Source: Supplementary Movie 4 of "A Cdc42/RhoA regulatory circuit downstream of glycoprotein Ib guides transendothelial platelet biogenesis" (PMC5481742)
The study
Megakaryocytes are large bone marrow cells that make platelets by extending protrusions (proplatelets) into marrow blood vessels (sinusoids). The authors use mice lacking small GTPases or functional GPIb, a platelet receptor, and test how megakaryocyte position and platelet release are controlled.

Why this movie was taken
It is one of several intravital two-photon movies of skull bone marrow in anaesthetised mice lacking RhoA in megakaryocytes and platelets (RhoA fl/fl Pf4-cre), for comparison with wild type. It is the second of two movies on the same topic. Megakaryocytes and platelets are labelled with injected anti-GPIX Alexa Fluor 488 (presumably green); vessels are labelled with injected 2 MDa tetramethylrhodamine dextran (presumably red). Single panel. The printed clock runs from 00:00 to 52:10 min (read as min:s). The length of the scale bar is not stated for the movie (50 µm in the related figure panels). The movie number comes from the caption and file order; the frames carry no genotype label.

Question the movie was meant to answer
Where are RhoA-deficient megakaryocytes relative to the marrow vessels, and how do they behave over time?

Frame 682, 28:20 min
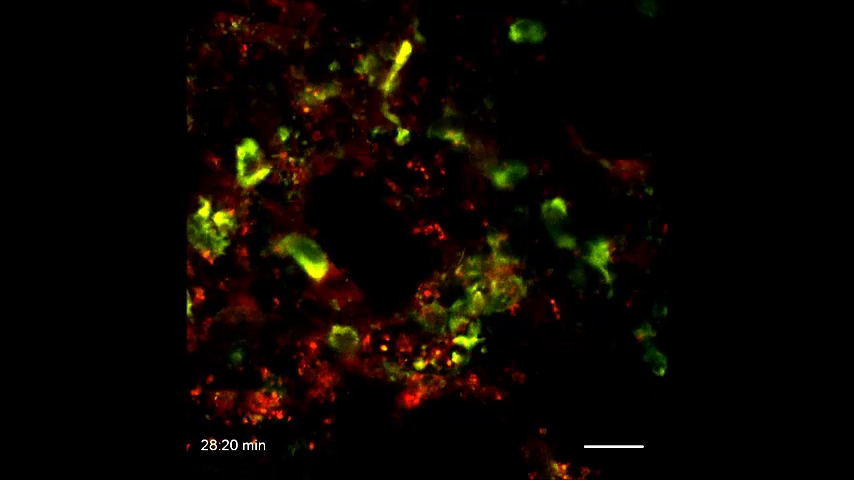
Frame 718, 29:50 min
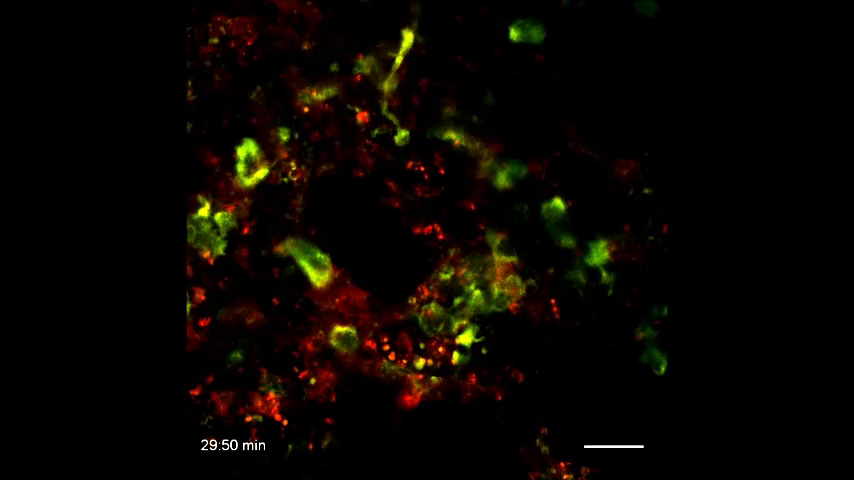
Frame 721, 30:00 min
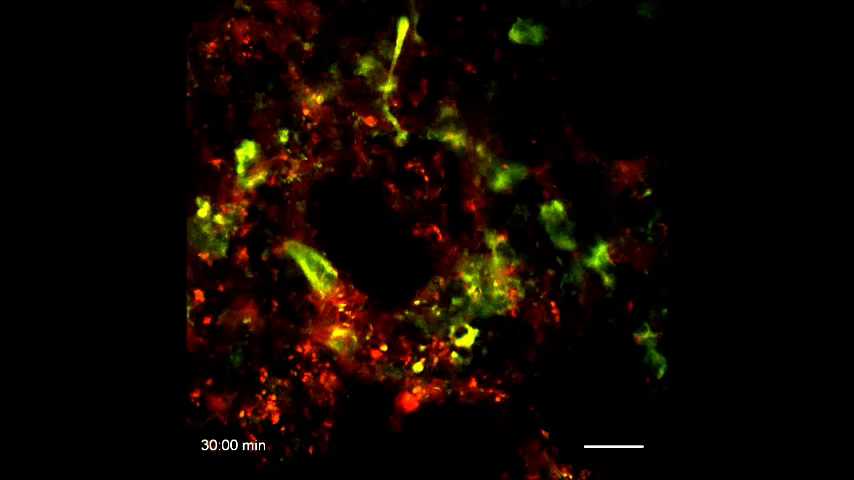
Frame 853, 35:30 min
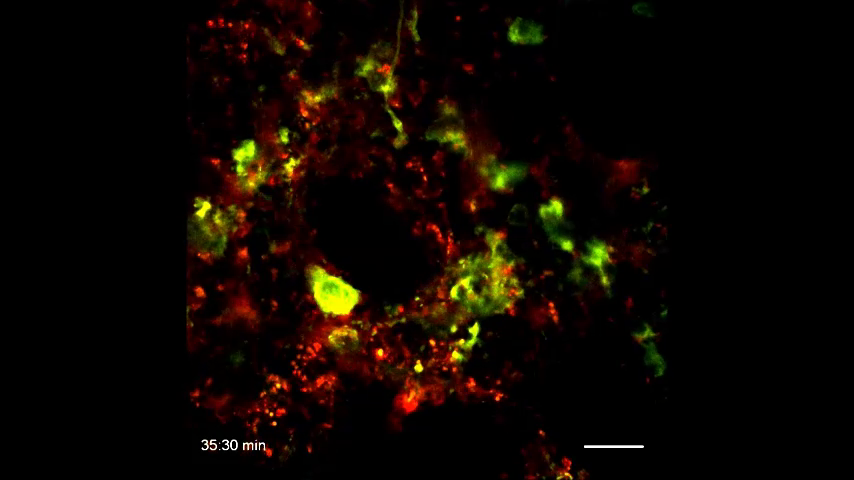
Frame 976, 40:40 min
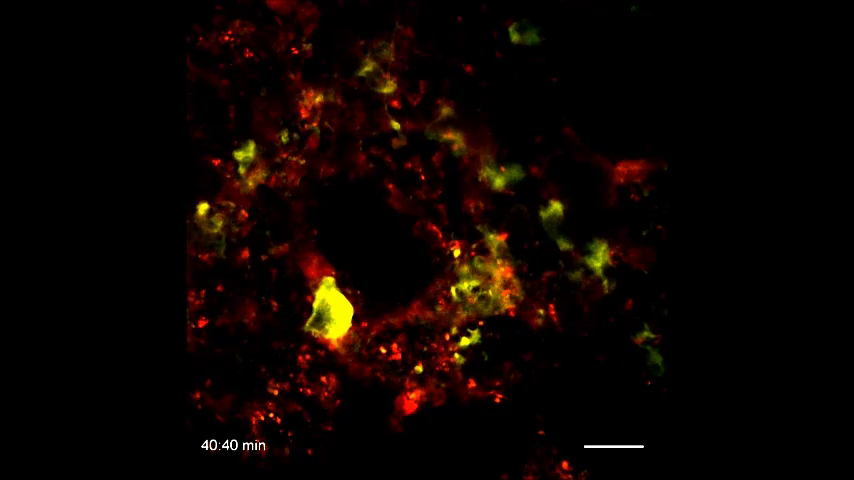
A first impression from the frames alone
A whole megakaryocyte detaches, travels along a sinusoid, hits a second lodged body and stalls. Seen: after about 28 minutes of nearly fixed position, the whole cell moves along the vessel while neighbours stay put. It deforms into a teardrop, reaches the rimmed body at about 37-38 min, and then stops. Known: megakaryocyte bodies normally stay outside the sinusoid and send only proplatelets into it. Inference: an adherent intraluminal cell let go, was pushed by blood and was caught by a second cell. The background concerns position, but this delayed start and collision suggests that intraluminal megakaryocytes can accumulate by catching one another.

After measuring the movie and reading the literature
Platelet-making cell creeps along a marrow vessel
In one mouse lacking RhoA in its platelet-making cells, one megakaryocyte that the authors mark as lying inside a marrow vessel stayed near one spot for 28 minutes, then slid about 50 micrometres in roughly ten minutes and settled beside another rounded cell; it was already slowing before they touched, so the film does not show that the second cell caught it.

What this rests on: one cell and one event in one field. The tests that would settle cause (blood flow, a z-stack, an endothelial label) are not available.

Megakaryocytes normally keep their bodies outside marrow sinusoids and push only protrusions through the wall. The source paper reports that, without RhoA, whole megakaryocytes enter the vessel and adhere there. This movie was shown for that adhesion, but runs long enough to show one such cell move.

The movement is real. For 28 minutes the cell's centre creeps by less than 1 µm/min. It then advances at 2-8 µm/min, covering about 47 µm by 39 min, and is practically still by 42-44 min. It is the only one of 33 tracks to move over 20 µm. Neighbours drift by about 3 µm, and all four reference regions stay correlated (0.80-0.96) while the moving region drops to 0.36. Focus drift cannot be the whole story, although onset coincides with a focus change. Brightening is not interpretable because of saturation and a green dropout.

Luminal position is likely, not proven. Movie 3 shows the same field, with dextran and platelets in this lumen before the cell comes into view at about 10 min. The authors mark this cell as intrasinusoidal at both positions in Fig. 3f. Red remains behind the departing cell at first but later fades to the reference level, so refilling is weak support. If Movie 3 directly precedes Movie 4, which is inferred, the cell stayed near its first site for at least about 48 min, longer than the stated 30. The two 'adhesion' movies are not independent examples.

The first reader's cause is weaker. Slow sliding suggests wedging, rolling or continuing adhesion; active crawling remains possible. The front touches a rounded body at 37-38 min, but speed had already fallen from 7.7 to 2.4 µm/min, and movement continued for several minutes. The site is also a vessel junction. Contact is seen; capture is untested.

No confirmed repeat was found in five movies. Wild type (0 of 16 tracks) and double mutant (0 of 30) had none above 20 µm, but those movies are shorter. Movie 2 has two unverified candidates, and the rimmed body may itself have shifted in Movie 3.

Whole megakaryocytes distorting and leaving marrow have since been imaged in integrin-deficient mice (PMC12507435). What is left is one slow slide ending beside another cell, pictured at both positions in the source figure: a new case of a known kind.

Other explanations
(a) Active crawling along the wall: tapered rear and gradual speed fit; flow unknown, so not excluded. About 20%.
(b) Focus drift through an oblique cell: 28-30 min dimming and the rise in brightness and area fit; 4 of 4 stable reference regions and 9 min of continued motion inside one block speak against it. Sole cause about 5%; a partial contribution is likely.
(c) Caught by a second lodged megakaryocyte (first reader): contact and final apposition are seen in 1 of 1 event, but slowing precedes contact, motion continues after it, and the site is also a junction. About 10% as the main cause of arrest. The rimmed body's identity and luminal position are inferred; the authors do not mark it.
(d) Still transmigrating, with a tail in the wall letting go: the narrow rear fits. Under 10%.
(e) Laser damage or local thrombus causing arrest and brightening: saturation is strong, otherwise no direct evidence either way.
These concern different parts of the event and need not sum to 100%.

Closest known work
Nearest besides the source: PMC12507435 (opened, passages; eLife 2025). Itgb1/Itgb3 double-null mice: intact megakaryocytes in sinusoid lumens, intravital two-photon with the same labels showing distortion and exit of cells (Fig. 4D-E, Video 3), megakaryocyte nuclei in lung capillaries. Same: whole-cell luminal entry and deformation. Differs: genotype. Left as new: a resident luminal cell sliding slowly and settling beside another rounded cell, in one event; Video 3 was not seen, so overlap is possible.
PMC5481742 (opened; source): same cell pictured at both positions, described only as adhesion.
PMC6211653 (opened, passages): large protrusions anchor to luminal endothelium; a protrusion, not a whole cell sliding.
PMC5527048 and PMC9745136: abstract openings only; slow megakaryocyte migration in marrow, and megakaryocytes trapped in lung capillaries.

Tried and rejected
Lateral drift as cause: rejected. Pure focus drift: rejected as sole cause. Splice-only jump: rejected, motion outlasts the break. Brightening as biology: not accepted. Movie 3 as a repeat: rejected, same field. Arrival time in Movie 3 from a fixed box: inconclusive; green rises only from about 67 to 79-83 at 9-11 min and falls later as the cell shifts out of the box and the field dims, so arrival is by eye only. Flow direction: not measured. Rimmed-body template fits at 38-44 min: discarded as unreliable, so a brief push then is not excluded. Movie 2 tracker hits: left unverified.

